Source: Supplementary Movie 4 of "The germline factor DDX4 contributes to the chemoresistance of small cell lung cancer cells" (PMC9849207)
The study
The authors overexpress DDX4, or disrupt its gene by CRISPR, in human small cell lung cancer lines that express it (H69AR and SHP77), and compare shape, movement, drug response and protein content with control lines (NanoLuc for overexpression, scrambled guide RNA for knockout).

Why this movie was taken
It is one of two movies the text cites for the DDX4-knockout cells. The caption gives only the movie number, so it is not certain whether this file shows the knockout or its scrambled-guide control. The line is probably H69AR, filmed live every 30 min for about 48 h, which fits the 95 frames; SHP77 was filmed every minute. Single panel, greyscale transmitted light, 10x objective on an EVOS microscope with CO2 incubation; no fluorescent marker. No clock or scale bar is visible in the frames supplied.

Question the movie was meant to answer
What shapes do the cells take, how do they sit on the dish and contact each other, and how do they move over time?

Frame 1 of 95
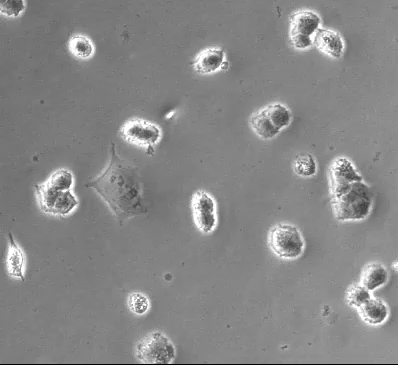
These are human small cell lung cancer cells, probably H69AR, a drug-resistant line known to grow attached to plastic although its parent line grows as floating clumps. How such a cell sits reflects a balance: integrin adhesions and actin-driven protrusion flatten it onto the dish, while cortical actomyosin tension rounds it up and cell-cell adhesion gathers it into clusters. DDX4 is an RNA helicase best known from germ cells, where it helps regulate RNAs; the experiment asks whether losing it in these tumour cells shifts that balance and their movement. Whether these cells are knockouts or scrambled-guide controls is uncertain, so their shapes cannot yet be credited to DDX4.

At the start, rounding and cohesion dominate. Most cells are compact, and their strong phase halos mean they stand tall with little spreading. Several hold together in groups of about two to four or more, some pressed along broad shared borders, others, like the trio at lower right, meeting at narrow contacts. Some pairs could be recent daughters, but one frame cannot show that. Spreading is possible here: one cell lies thin and polygonal, drawn into pointed corners that are probably anchored, and another is a spindle with tapered ends. Sparse plating leaves open dish between groups, so movement and new contacts should be easy to follow.

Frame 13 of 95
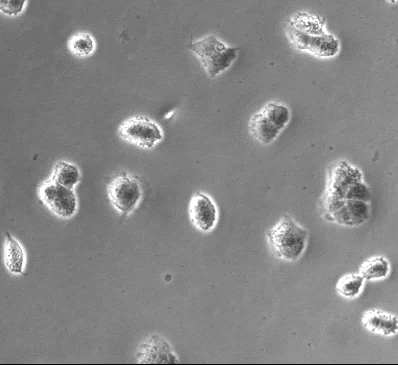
Over roughly six hours the cells divide as well as switch between spread and rounded states. The small haloed cell above the flat one rounds into a smooth sphere by one hour, and half an hour later it is two blebbing bodies, almost certainly mitosis followed by cytokinesis. The daughters stay pressed together and spread into one flat, pointed patch with no clear border, so division here leaves sisters in contact. The flat cell shows the other kind of change: it keeps reshaping its thin margin, briefly reaches the neighbouring cluster, then pulls in to a compact, strongly haloed body with a short trailing process. Its flatness is therefore a reversible state, probably set by adhesion-backed protrusion against actomyosin contraction. Most cells stay close to where they began, so shape change outpaces travel.

Cohesion depends on the contact. The large cluster stays together while its cells rearrange, but the trio's lower cell loses its narrow link, rounds into a bright sphere, and then within half an hour becomes an elongated, blebbing body with two dark masses, probably a second division. In the left-hand group, small separate bodies appear abruptly midway and then blebbing cells repack; division or a burst of contraction could explain that. Two small round cells vanished within the first hour, probably because they were barely attached.

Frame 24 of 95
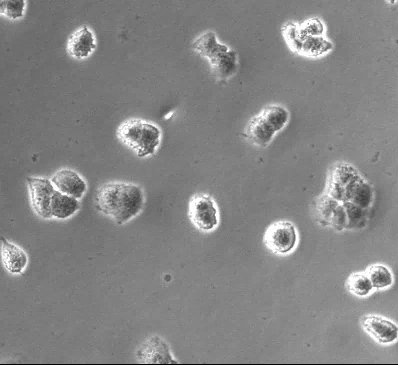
The culture is proliferating, and much of the rounding is best explained by mitosis. The once-flat cell that had pulled in beside the left-hand group becomes a smooth, bright sphere within half an hour. By an hour later its dark content has widened into a bar, and half an hour after that it is elongated, with two dark masses, a faint midline and fine peripheral spikes, probably retraction fibres, which in other cells stay attached and guide respreading (PMC7614879). It is broad and flat again about two hours later. Division is likely, but the boundary between daughters stays faint, so close-packed daughters and incomplete cytokinesis both remain possible. Its earlier retraction may have been preparation for mitosis. A second spread cell, below and left of the large cluster, has just rounded the same way. The trio's detached cell keeps two dark masses side by side for several hours before tapering at the field's edge, which supports its having divided.

Contacts remain dynamic. At the top of the large cluster, a bright, rounded mass draws down and a deep cleft opens beside it about three hours in; the cluster closes over again within about an hour, so the group survives a strong internal contraction, perhaps a mitosis. The lower-right pair replaces its narrow link with a broader border, and the left-hand group flattens into three distinguishable cells and opens a cleft. Little net travel accompanies this.

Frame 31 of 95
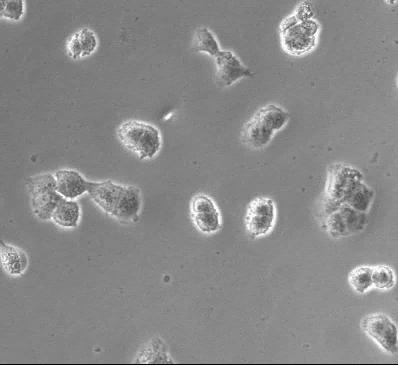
The cells keep dividing, and the sphere beside the large cluster now gives a clearer division. It stays round for about two hours, then within half an hour becomes a long, waisted body with two dark masses, consistent with anaphase or cytokinesis. Half an hour later the two halves have drawn back into a compact oval, probably daughters adhering along a broad border. Separation is still unproven, but this recoil shows how a division could leave a tight pair rather than two dispersed cells. The sphere also slides away from the cluster by about its own diameter over these three hours, the largest shift so far, as expected if rounding leaves it only loosely held.

New contacts also form through spreading. The body that respread after its likely division briefly shows two domains divided by an oblique line, which favours two daughters. It then tapers toward the left-hand group, and the two join through a narrow bridge about three hours into the interval; its drawn-out shape suggests tension on a fresh adhesion. The sister cells at the top narrow their connecting neck as the lower one extends a pointed corner away, yet they stay joined. In the upper-right group, one small granular cell is displaced to the edge while the rest compact, through rearrangement or perhaps early death. The large cluster closes its central gap.

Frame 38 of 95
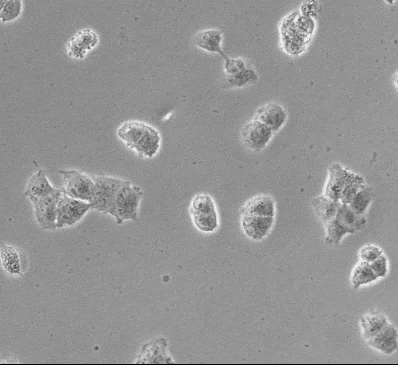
Division now adds a cell to a group in plain view. In the lower-right pair, one rounded cell is replaced within half an hour by two smaller, rough-edged bodies, almost certainly daughters. They stay with their neighbour, shuffle around it and pack into a compact trio by the end, so proliferation builds clusters here without cells having to migrate together. The sphere that divided earlier supports the same reading: a straight border sharpens between its two halves as the pair broadens.

Adhesion then turns some groups into sheets. The left-hand group's narrow bridge widens within about an hour into a broad junction, and its cells flatten, with concave edges between pointed corners that suggest contractile tension between anchored sites. A cleft nevertheless reopens on its upper side. The large cluster also extends a pointed foot. The top pair, sisters from the first hours, stretch their neck into a thin tether; it could be an intercellular bridge never cut after division, or an adhesion drawn out as they spread apart.

The trio's detached cell again shows two lobes at times, in keeping with its earlier division.

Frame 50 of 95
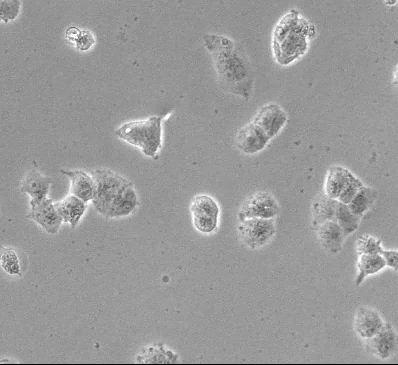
Contacts between these cells prove adjustable, loosening and reforming while groups stay roughly in place. The lower-right trio unpacks within about an hour: one cell moves outward but keeps a narrow bridge to its neighbour, which keeps a drawn-out tail, as if protrusion outpulls an adhesion that still holds. The top pair does the opposite. Its tether shortens within an hour and the two sisters become one flat, elongated patch with no clear border. Because they came from one division and stayed joined, regression of an incomplete cytokinesis is the leading explanation; in other human cells, daughters linked by a bridge have been filmed merging hours later into one multinucleate cell (PMC4891019). Fusion or overlap remains possible, since nuclei are not resolved.

The left-hand group's cleft widens until narrow contacts link several cells, while its right-hand part smooths into a rounded, spread patch. The daughters of the central sphere flatten but keep their straight border, consistent with post-mitotic spreading. The trio's detached cell is now two clear bodies.

A compact cell below the top pair has stayed put, then within the last half hour extends a corner to a bright speck fixed on the dish beside it and becomes a taut triangle. Reaching a new anchor therefore changes its whole shape. The granular cell at upper left turns into pale, vesicle-like rounded bodies, which suggests death rather than division.

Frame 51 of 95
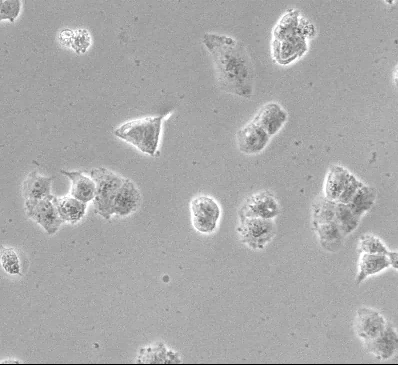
Contractile tension now shapes the triangular cell below the top pair: its three corners hold, the upper one still on the fixed speck, while its bowed, uneven lower edge pulls nearly straight within half an hour. Fixed corners and taut sides suggest actin cables strung between adhesions, so the cell is anchored under load rather than travelling.

The left-hand group keeps its contacts as its members remodel separately. The small lower cell withdraws its pointed foot and becomes more compact without leaving its neighbours, while the smooth right-hand patch develops a notch in its lower margin and two more distinct granular bodies. These are probably two adherent cells, perhaps the daughters left unresolved earlier.

The top pair still shows no dividing border, as expected if its sisters have merged, though overlap is not excluded. The granular cell at upper left looks still more vesiculated, strengthening the case for death. Most other groups barely move.

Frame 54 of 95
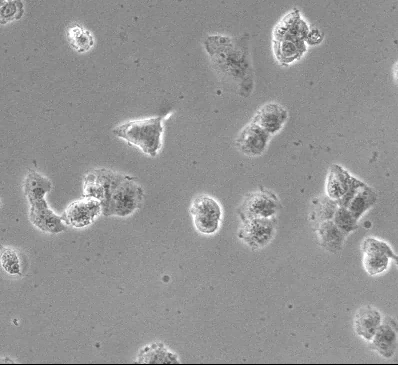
Contraction remodels the left-hand group faster than its cells travel. Within half an hour its upper middle cell pulls in the pointed arm that reached into the cleft, rounds up and tucks against the right-hand patch, so the cleft becomes an open bay. The small lower cell then rounds too, and in the last half hour turns bright, elongated and rough. Its contact with the left pair shrinks to a narrow neck but holds. Mitotic entry, cortical contraction with blebbing or early damage could explain this; no daughters are visible. The upper cell now looks smaller and vesicle-rich, possibly stressed or partly covered.

Beside the large cluster, the lower trio's anchored foot withdraws and two members compact together, still tethered to the third. The cluster itself pulls its outer edge straight between two corners, again suggesting shared tension.

In the upper-right group, the granular cell protrudes on a narrow attachment, favouring extrusion, probably of a dying cell. The vesiculated cell at upper left shrinks further.

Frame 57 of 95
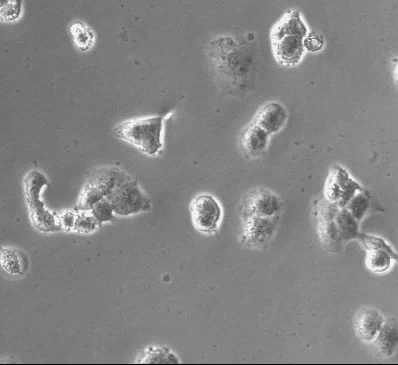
Rapid remodelling within the left-hand group now most likely includes a division. The bright, rough lower cell gives way within half an hour to a haloed body beside a smoother dark one. By an hour, the haloed body itself has been replaced by two small bodies in a chain, blebbing at the edges, while the smooth cell persists separately next to the right-hand patch. Mitosis in the lower cell is now favoured over damage. The smooth cell is present before the two blebbing bodies and remains beside them, so it is probably a neighbour, perhaps uncovered from the patch, rather than a daughter. The chain still links both sides, while the left pair narrows into a taut crescent and the patch spreads a broad margin and a pointed corner.

Protrusion also connects separate groups. In the last half hour, the lower trio and the large cluster meet through a thin bridge between tapered corners, so clusters can grow by reaching out as well as by dividing.

The top patch flattens further without a border. In the upper-right group, the granular cell rounds up but stays attached, so its extrusion remains incomplete. The triangular cell holds its corners.

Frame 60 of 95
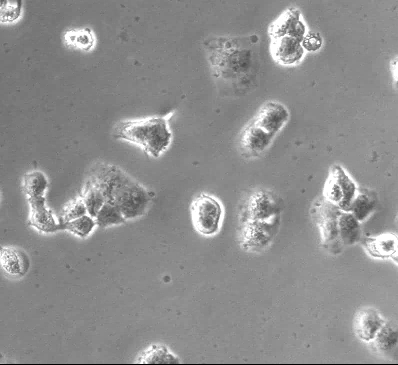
The disturbed chain in the left-hand group recovers as living, adherent cells, which strengthens the case for division and argues against lethal damage. Within half an hour its two blebbing bodies pack side by side. By 1.5 hours they are spread, angular cells with a clear border, still joined to the left pair by a narrow neck. The neighbouring patch spreads too, and borders now show several cells within it, although their parentage remains unresolved.

In the lower trio, the round cell brightens around a compact dark mass within half an hour and stays that way, so mitosis is likely, but no daughters appear. Its tapered neighbour still reaches the large cluster, though the final contact is too faint to confirm. The cluster withdraws its pointed outer corner as its internal borders sharpen.

The triangular cell keeps its upper anchor while its taut right side bulges outward within an hour, probably through local protrusion or released tension, so its anchored state is adjustable. The upper central pair fills in its waist, broadening its contact. The upper-right granular cell remains attached.

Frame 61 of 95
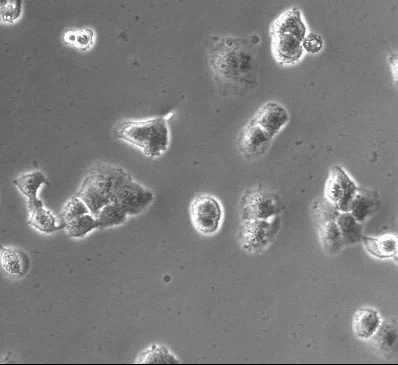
The left-hand group is shifting load between its adhesions. Within half an hour the upper cell of the left pair goes from rounded to flat, planting a pointed corner on either side while its inner edge turns deeply concave. This fits new protrusions attaching to the dish, with actomyosin then pulling the free edge taut between them. The pair's shared waist thins as the cell spreads outward, yet it holds.

The two probable daughters next to them do the reverse: they draw in their angular outline, round up together and press against the neighbouring patch along a straighter, sharper border. Only a thin bridge now joins them to the left pair, so cohesion is strengthening on one side and stretched on the other.

The triangular cell's bulging right side loses its ragged edge and settles to a smooth, gentle curve, while its lower corner blunts into small bleb-like bumps; its upper anchor stays, so tension is partly restored rather than fully. The round cell of the lower trio still shows no daughters, leaving mitosis unconfirmed.

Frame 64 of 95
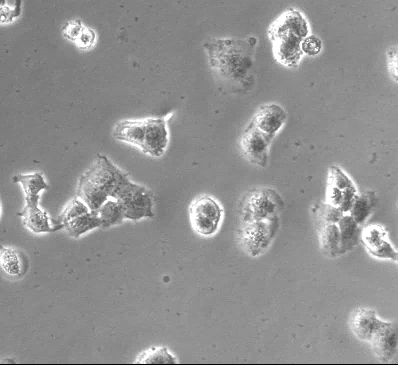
The left-hand group shifts from rounded cohesion toward spreading under tension. Over 1.5 hours its patch exchanges a smooth outline for a peaked, angular one with small spikes at the far corners, probably anchored sites, while bright clefts open between its cells. The adjacent probable daughters become angular again, and the left pair's thin waist thickens as its lower cell flattens, so that stretched contact was reinforced rather than lost.

In the lower trio, the long taper toward the large cluster is still present at half an hour and gone by an hour, and the bright cell now lies against the cluster's edge, trailing a process behind it. It shifts by roughly half its diameter as the taper vanishes, so contraction along the bridge probably hauled it in. It elongates but shows no daughters, so mitosis remains unproven.

The triangular cell now shows two rounded domains separated by a line, so my single-cell reading may be wrong: it could be two adherent cells or one binucleate cell. The lower-right pair loses its sharp border as its round cell flattens, and the upper central pair plants a pointed foot.

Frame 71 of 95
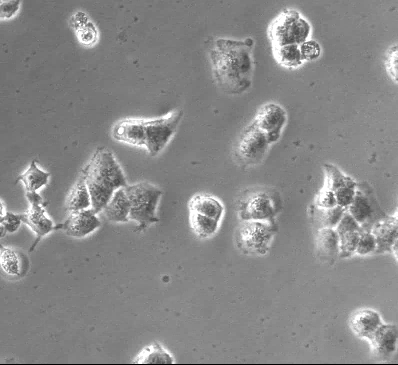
The bright cell hauled against the large cluster now most likely divides, and its progeny become part of the sheet. It stays round for another half hour, then within the next is replaced by a chain of rough, blebbing bodies reaching across the cluster's lower edge, as the other likely divisions in this field also blebbed. It had been rounded for four to five hours, against about two for the sphere that divided earlier beside the cluster, so its mitosis may have been slow or its rounding may have begun before mitosis. By three hours the bodies have smoothed into small cells with clear borders, and the shared lower margin is briefly pulled straight, probably by tension across the new junctions. Trio and cluster are now one group, built by contraction, division and adhesion together.

Elsewhere contacts are reworked. The spread daughters beside the cluster open a bright cleft along their border but remain a pair. In the left-hand group, one probable daughter stretches up along the patch, while the left pair's lower cell extends a thin process and, in the last half hour, joins a cell at the field's edge. The triangular body keeps its internal border, favouring two adherent cells. The upper-right granular cell nestles back against its group, which weakens the extrusion reading.

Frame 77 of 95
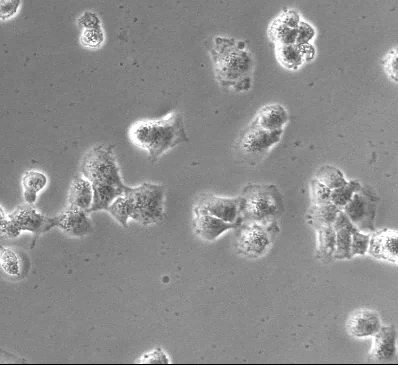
Protrusion followed by spreading joins two separate groups. Within half an hour the compact pair between the left-hand group and the spread daughters sends a tapered arm to the upper daughter. Over the next hour that contact broadens and the pair flattens behind it, giving a four-cell group by three hours. Attachment probably gave the pair an anchor to spread against, so the gap closed by reaching rather than migration.

The spread daughters also rebuild their own contact: the upper one curves a thin arm around their cleft by 1.5 hours, and the enclosed gap has largely closed by the end.

Contraction dominates elsewhere. In the triangular body, the blunt left end swells into a bright, rounded mass about 1.5 hours in, while the other side stays flat and anchored. The line between them is still visible then, so one of two adherent cells has probably rounded for mitosis beside its neighbour; the bright end later hides the line. The left pair's upper cell drops its pointed corners and rounds over the last hour, still held by its waist. The top patch's upper margin caves in, then refills. At the large cluster's lower edge, a cell turns bright and rounded, possibly entering mitosis, without visible daughters.

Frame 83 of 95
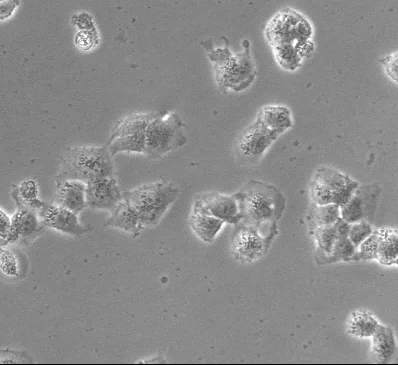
Contraction is followed by a fast burst of membrane activity and respreading, most likely division, at two sites. In the triangular body, the rounded end becomes a bright, blebbing V within half an hour and flattens over the next hour. By three hours the body is a broad sheet with an internal border, so the earlier swelling was probably mitotic rounding of one cell while its neighbour stayed anchored. The rounded cell at the large cluster's lower edge turns rough at one hour and, by the end, two smaller bodies with a clear border lie there, probably daughters, although they sit at the edge of the field.

The left pair's upper cell blebs violently at one hour too, but ends differently. It is left as a compact, two-lobed body that stays small and granular, with at most a thin flat margin around it, in contact with its neighbours. No daughters are resolved, and the lost volume and slight respreading make damage or death at least as likely as division. Blebbing alone therefore does not identify a division.

Spreading again builds contacts: the left-hand patch flattens outward and, in the last half hour, meets a corner of the newly spread sheet. The top patch instead withdraws its upper margin, leaving two prongs that are probably still anchored.

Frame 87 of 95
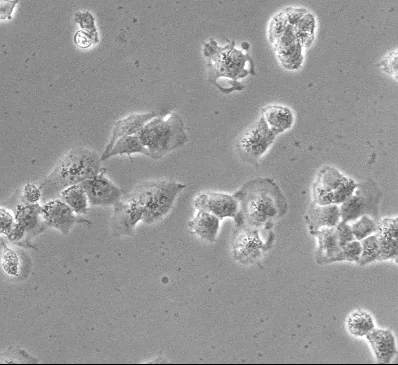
Tension now pulls against held adhesions, most clearly in the top patch. Between half an hour and an hour in, its granular body draws into a compact centre while knobbed prongs and a thin lower strand stay put, opening bright gaps around it. Partial retraction around persistent adhesions fits best; early damage is possible, since the body has not respread.

The newly spread sheet shows three apparent cells from about an hour in, the number expected if one of two cells divided, and its lower one tapers to a point beside the left-hand patch. That patch spreads outward with a straight edge, so their junction looks narrowed, perhaps barely touching. The left-hand group is also stretched on its other side: its flat right-hand body draws away from the rest, leaving a narrow contact. The small granular cell that blebbed earlier stays compact among its neighbours.

The compact pair in the four-cell group rounds up and opens a bay, but its upper cell keeps the link to the spread daughters. In the large cluster, the bright cells at its outer end flatten and borders sharpen, so recent progeny settle into the sheet. One lower-right cell rounds on a narrowed neck, possibly before mitosis. The upper-right granular cell merges into a smoother group outline, further weakening extrusion.

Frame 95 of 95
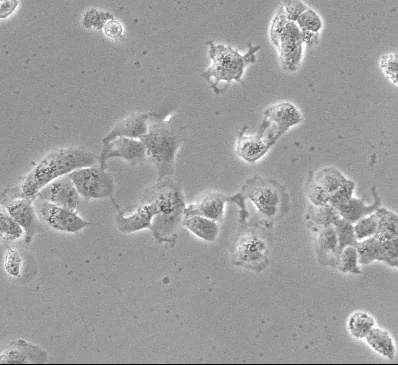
By the end, reaching protrusions have joined separate groups into a loose network, while contraction keeps the links narrow. The spread body between the left-hand group and the compact pair contacts that pair within about 2.5 hours. The overlying sheet sends a tongue down and reaches the same body by four hours, as concave gaps open between the sheet's own cells. The body's link to the left-hand group is different: that contact was already there and is drawn out into a thin strand, while the group's own cells flatten into large, sharply bordered neighbours. Beyond the pair, the bridge to the spread daughters thins into a forked strand, so new contacts form as older ones are stretched.

The large cluster withdraws its thin outer sheet within two hours, leaving a curved process probably held by a residual adhesion. The upper central pair likewise retracts its lower margin and opens its waist, then rebuilds a broad bridge in the last half hour.

The top patch stays angular on its prongs, only partly closing its gaps. The upper-right group's granular cell is distinct at the edge again, so its apparent merging was not lasting. Without the control, none of this can be assigned to DDX4.

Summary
These lung cancer cells balance adhesion-backed spreading against actomyosin rounding and cell-cell cohesion (mechanisms inferred, as nothing is labelled). Times assume 30 min per frame. At 0 h most cells are compact, alone or in small groups. Division starts early: by 1.5 h one cell has rounded and become two blebbing bodies, and about nine probable divisions follow one another to 41 h, some better resolved than others. Daughters usually stay in contact, so division builds groups. By 6 h the flat cell has pulled in; it rounds and probably divides by 8 h, then respreads. By 18.5 h the left-hand group has flattened into a sheet, and by 19.5 h a pair of sisters has lost the border between them. From 24.5 h taut edges between fixed corners suggest contraction against held adhesions. Around 31 h a cell is drawn along its bridge to the large cluster, and by 35 h its probable progeny have joined that sheet. Between 35 and 41 h the compact pair reaches the spread daughters and further cells round, bleb and divide. By 47 h division and protrusion have linked groups into a loose network, while one cell at upper left has probably died and another has shrunk after violent blebbing.

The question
The movie answers the descriptive question partly. Cells are round, spindle-shaped, polygonal or broadly flat, and many switch between these forms, often around division (frames 1, 4, 17, 57, 95). They sit on the dish either tall and haloed or spread, with pointed corners that are probably anchored (frames 1, 57, 95). They contact through broad borders, narrow necks and thin bridges that loosen and reform (frames 38, 57, 71, 95). Movement is mostly reshaping, protrusion and local shuffling. The compact pair shifts by less than a quarter of its own length in 35 h; the clearest displacements are a rounded, dividing cell sliding by about its own diameter in 3 h (frames 24 to 30) and the cell hauled to the large cluster (frames 62 to 64). Speed across the population and adhesion strength were not measured. Because the genotype is uncertain and no control is identified, the movie says nothing about the effect of DDX4.

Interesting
First, reaching an anchor changes shape. The compact pair stays rounded for about 35 h, then flattens after its arm reaches a neighbour (frames 71 to 77), and a compact cell becomes a taut triangle within half an hour of touching a fixed bright speck (frames 49 to 50). Contact may supply an anchor or signal for spreading. Confidence is low to moderate, from two cases. Blocking cadherins or integrins, or placing cells at set distances on micropatterns, would test it.

Second, the top pair are sisters from one division (frames 3 to 4). They stay joined, stretch a tether (frames 32 to 38), then lose their border as it shortens (frames 38 to 40), and the single-looking body later contracts onto prongs (frames 83 to 95). Late failure of cytokinesis could make a multinucleate cell, as filmed in other human cells (PMC4891019); fusion or overlap is possible. Confidence is moderate for the shared origin and low to moderate for the merger. Nuclear, midbody and membrane labels would separate these.

Third, several rounded cells bleb strongly, then respread as small adherent cells joined to their neighbours (frames 3 to 6, 54 to 60, 64 to 71, 77 to 83), but one that blebbed stayed small and granular (frames 79 to 95). High cortical tension at mitotic exit, with contacts kept, could build clusters from divisions, while similar blebbing can also precede damage. Confidence is moderate for the sequence, lower for each parentage. Histone and membrane reporters with faster imaging, and ROCK inhibition, would test it.

